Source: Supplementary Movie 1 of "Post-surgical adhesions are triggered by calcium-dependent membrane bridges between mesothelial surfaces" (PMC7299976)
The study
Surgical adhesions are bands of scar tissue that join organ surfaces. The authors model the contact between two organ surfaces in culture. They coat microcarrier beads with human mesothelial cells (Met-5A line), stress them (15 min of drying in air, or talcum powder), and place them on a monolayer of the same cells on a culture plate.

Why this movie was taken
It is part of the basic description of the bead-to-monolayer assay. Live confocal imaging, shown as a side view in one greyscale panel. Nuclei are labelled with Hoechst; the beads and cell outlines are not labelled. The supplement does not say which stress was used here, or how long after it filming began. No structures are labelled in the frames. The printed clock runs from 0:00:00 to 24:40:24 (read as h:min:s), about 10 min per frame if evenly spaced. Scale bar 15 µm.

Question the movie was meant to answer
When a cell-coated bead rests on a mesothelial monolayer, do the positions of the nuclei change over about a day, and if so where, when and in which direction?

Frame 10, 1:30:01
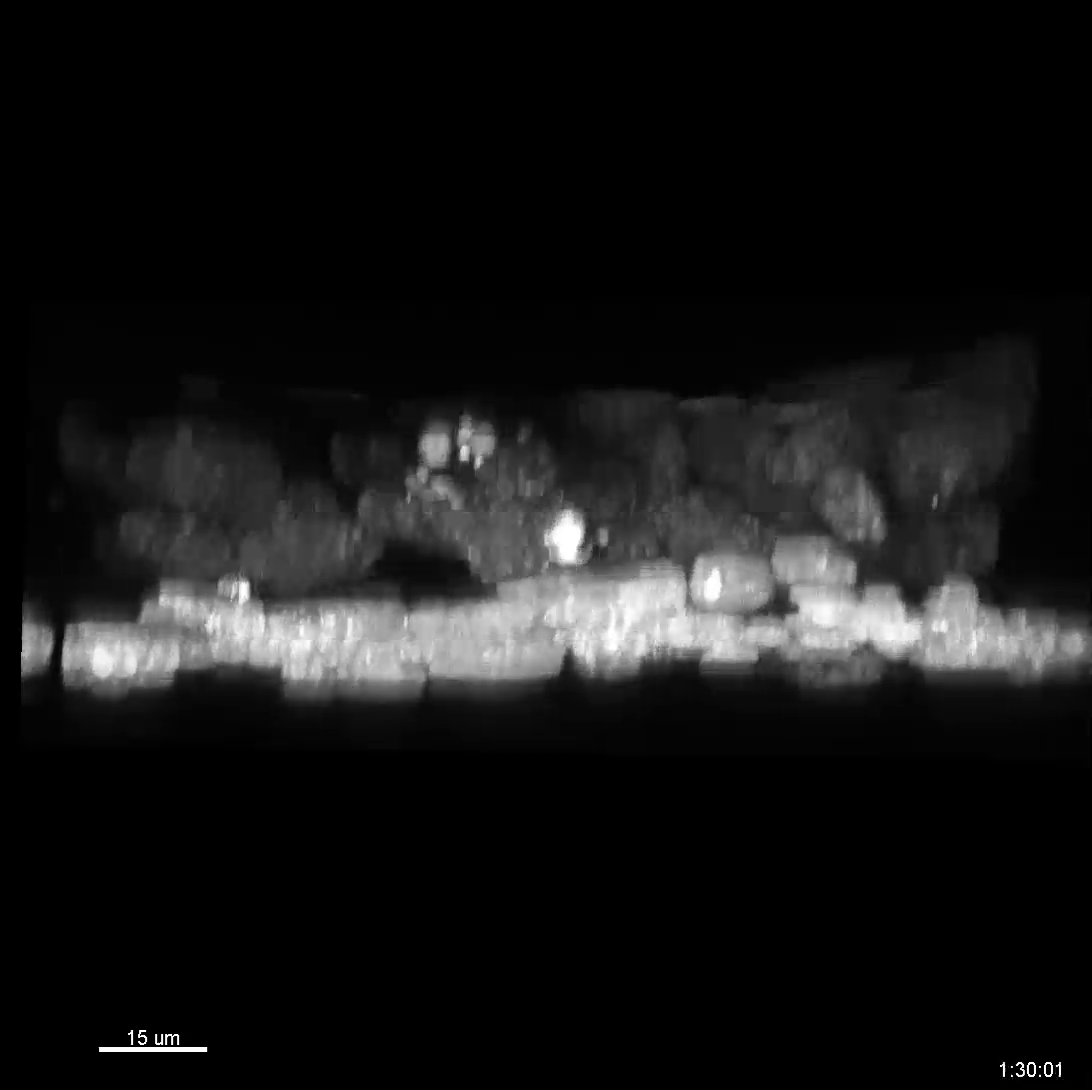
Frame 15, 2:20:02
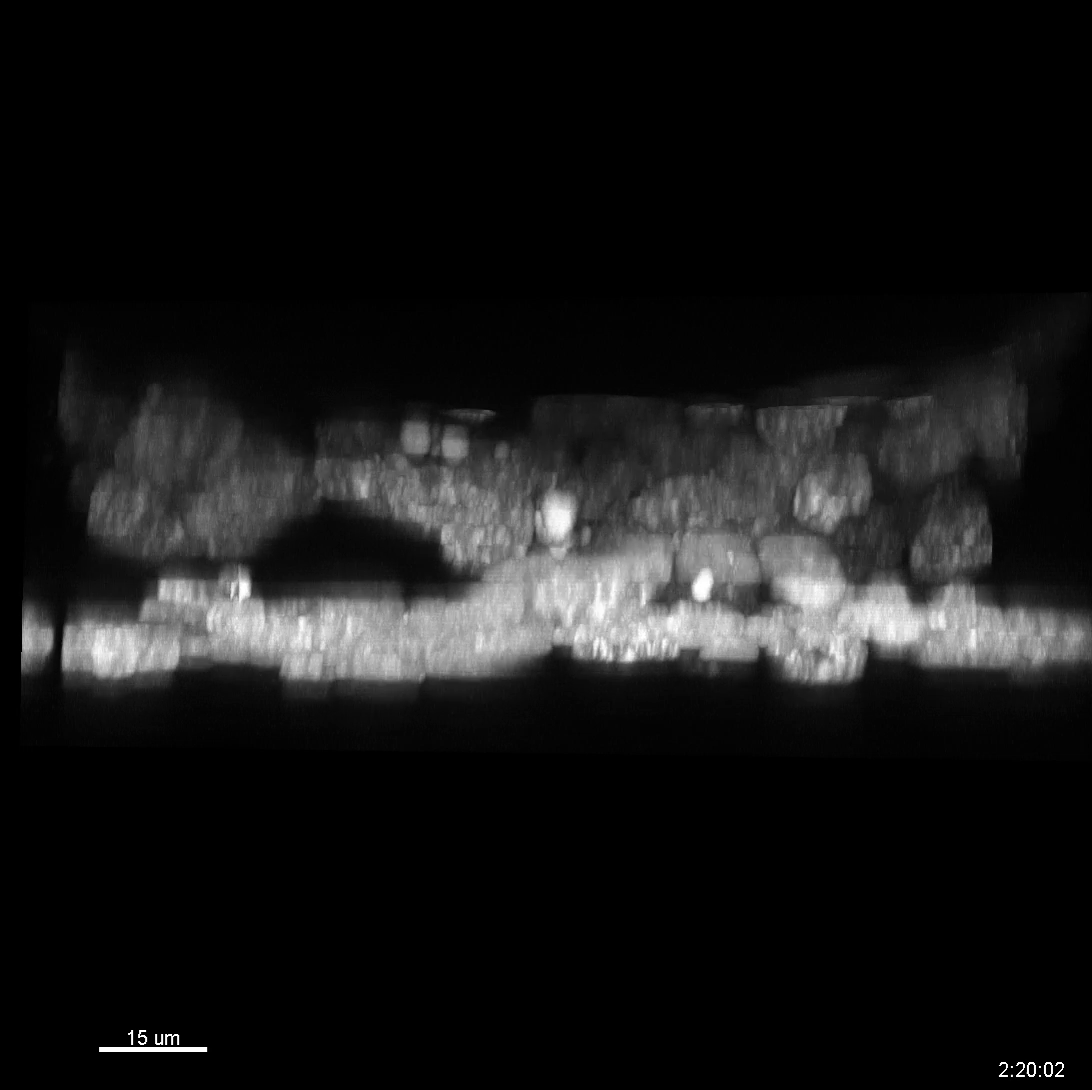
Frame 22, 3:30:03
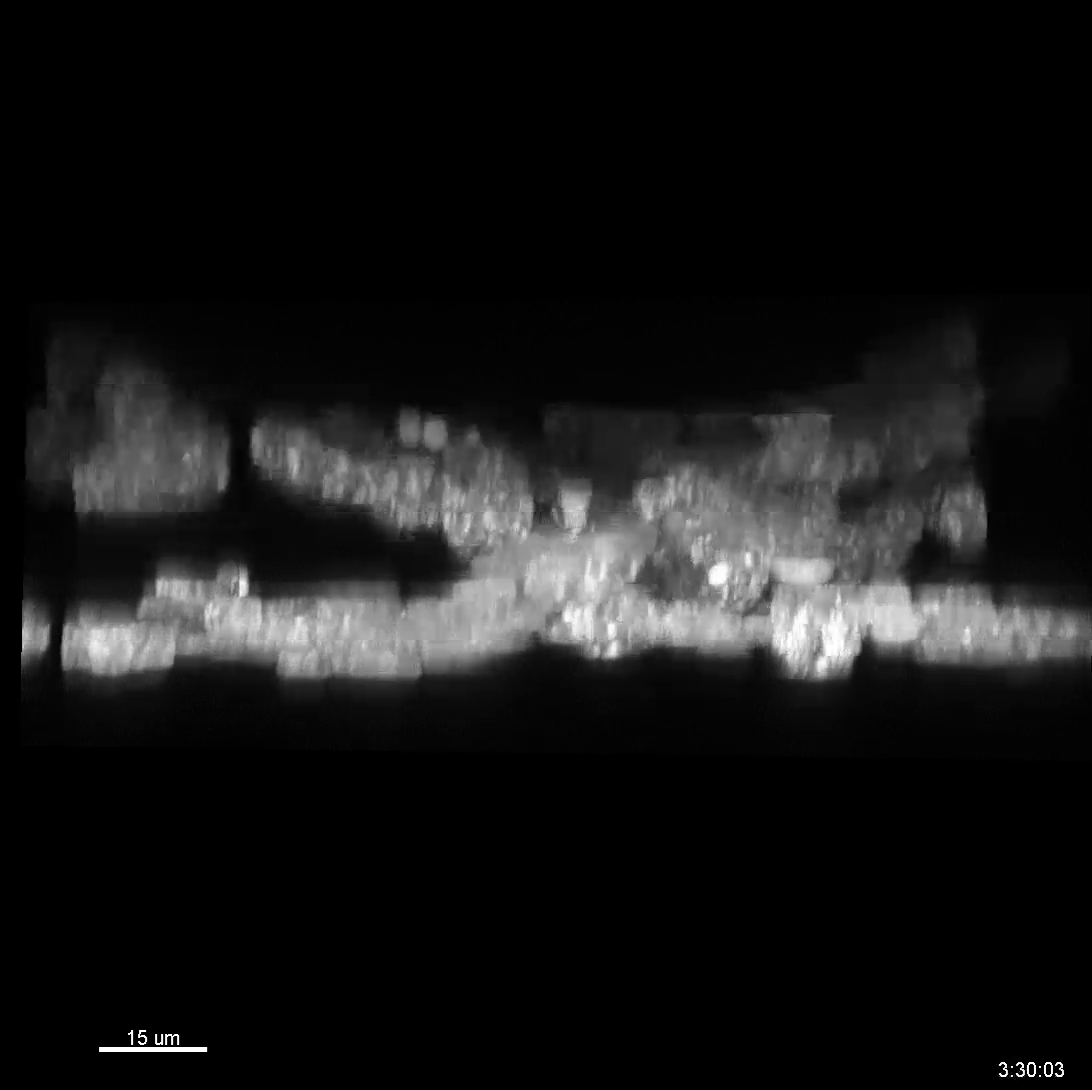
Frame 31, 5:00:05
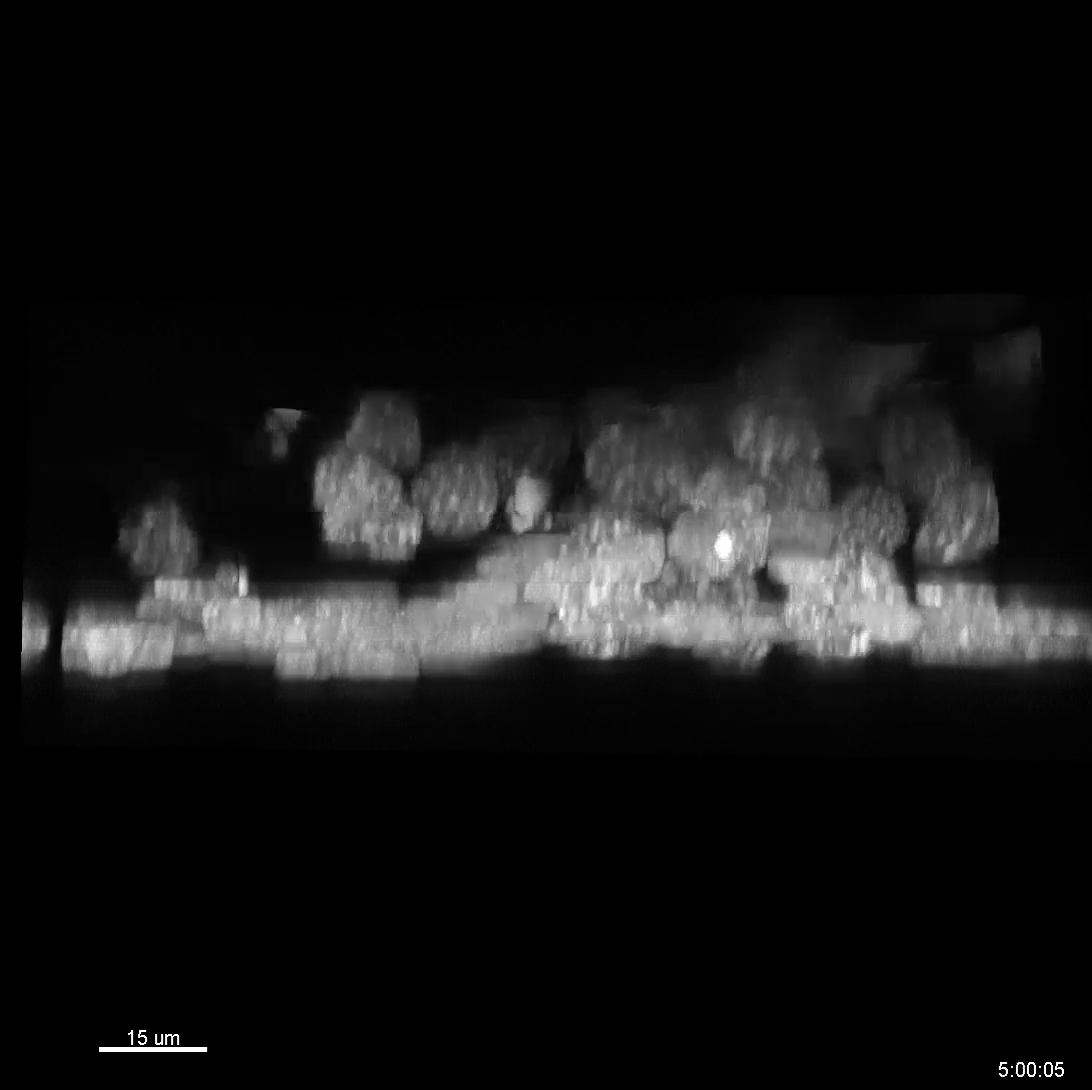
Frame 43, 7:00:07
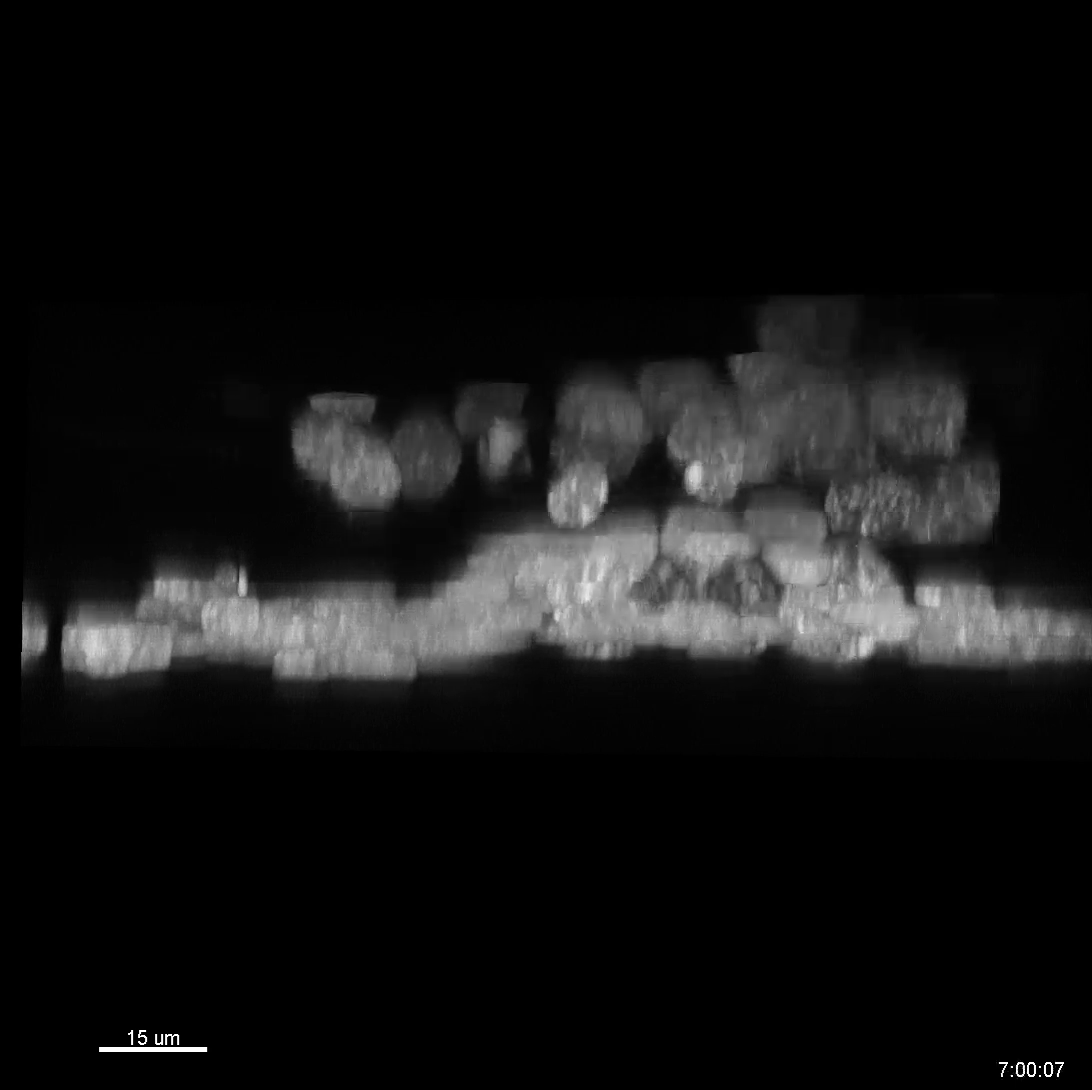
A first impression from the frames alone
The plate mound outlasts close bead contact by more than 15 hours. Seen: plate-side nuclei rise at the contact from about 1:30, stand in several layers by 7:00, and keep the same order to 24:40 although most bead nuclei have moved up and away. Established: normal mesothelium is a single layer. Inference: a few hours of contact may be enough to set a lasting multilayer, or the bead left cells behind. Weak points: some plate nuclei already lie at two heights away from the bead, and depth can look like height in this projection.

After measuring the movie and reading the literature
Cell mound persists, but bead stays nearby
In one film, nuclei under a cell-coated bead pile up over about seven hours and stay piled up for the rest of the day, but the bead stays within about four micrometres of the top of the pile, so the film cannot show that the pile outlives contact.

When a cell-coated bead rests on a mesothelial sheet, does the sheet keep a pile of cells after the bead lets go? The test that matters cannot be run: membranes are unlabelled, so neither contact nor its loss can be seen, and no film has the bead removed. What follows is one bead in one movie; none of the five other movies has a comparable view.

The pile is real. Relative to the flat plate, its top climbs from 2.8 to 8.6 µm on the left shoulder and from 3.9 to 11.9 µm at the centre by 7 h, and the lower edge of the left shoulder lifts too. It stands above the whole depth range of the flat band, so depth in a flat sheet cannot make it; a sloping tent and a true multilayer are not distinguished. Two nuclei were already raised at the start and can be followed by eye into the later cap, which argues weakly against the cap being made of bead cells.

From 8 to 24 h all three mound blocks follow plate drift to within 2 px. Yet the bead has not clearly gone. At the apex, eight of eight gaps between bead and mound nuclei are 2.6-4.3 µm, against 8-10 µm on the left flank. Against this, no apex gap was resolved before 7 h, and several other bands widen later.

Motion also dies down. From 12 h, 104 of 106 mound tiles and 74 of 96 bead tiles move less than 1 µm in 2 h; before 8 h, 3 of 64 bead tiles did. Dimming early frames to late brightness leaves the result intact. Two facts go against reading persistence as a simple field-wide stop: the mound settles first (14 of 18 tiles still at 8-10 h, when 0 of 16 bead tiles were), and the bead never stops fully. The flat plate was still throughout. The cause of slowing is untested; a settled bead, a quiescent sheet, and dye or light damage all remain possible, and the Methods read give no dose or viability control for this film.

The source paper reports the rise as cells pulled upward and shows the raised sheet at 6.5 and 9.5 h, with outlines touching at the apex. What is left is fifteen more hours of the same shape. The nearest other system opened, spheroids on mesothelium, clears the sheet instead.

Verdict: mound and persistence confirmed in one case; loss of close contact not confirmed; a multilayer set by brief contact cannot be judged. Bead removal at set times with two-colour nuclei and a viability dye would decide it.

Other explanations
(a) Self-supporting multilayer set by a few hours of contact: FOR, height kept in 3/3 blocks and mound stillness while the bead still moved at 6-12 h; AGAINST, contact not shown to end, 8/8 apex gaps are small. About 0.15.
(b) Bead cells left behind make the cap: AGAINST, two of two cap nuclei trace by eye to plate-bright nuclei at frame 1, and at least two bead-associated nuclei leave upward at frames 37-44; identities are by eye and without separate labels, so a partial contribution is about 0.15.
(c) Depth mistaken for height: the mound top stands 62-86 px above the upper edge of the flat band, so depth in a flat sheet cannot make it, but a sloping single-layer tent is not excluded; pure projection about 0.05. Whether it is a true multilayer is untested.
(d) Drift, focus, fading or compression as sole cause: drift is shared and the dimming control passes; about 0.02. Options can overlap.

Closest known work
Nearest: PMC7299976 (source; opened in long passages and Fig. 1e): same mound and rise, shown to 9.5 h; what is left is only that the shape remains for 15 more hours and that movement slows. PMC12110144 (opened in passages): spheroids on a mesothelial monolayer push cells aside and leave a gap; similar geometry, opposite outcome. PMC11468280 (opened in passages): Hoechst at 57 nM and above represses proliferation, 1.8 µM raises death after 36 h, in ARPE-19; bears on the dye rival but not a motility test, and dose here is unknown. PMC8718804 (opened in passages, abstract): light dose alters PC3 motility, with blue light. PMC8337086 (abstract only): topological defects alter mesothelial density, no bead.

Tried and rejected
My first draft said that everything stops; the tile counts do not support that, so it was narrowed. Fixed-threshold mound edge in frames 10-40 (bead merges). First automatic gap finder, unreliable late and at the apex; replaced by local half-depth gaps. Early block tracking in a check hits its 24 px search limit, so early motion is quoted from the 45 px search. Long-span tile matching is limited by appearance change and mismatches. Bright spot as a mound marker: it leaves with the bead. Adjacent-frame differences late: dominated by apparent key-frame compression. Literature searches gave no closer mound case.

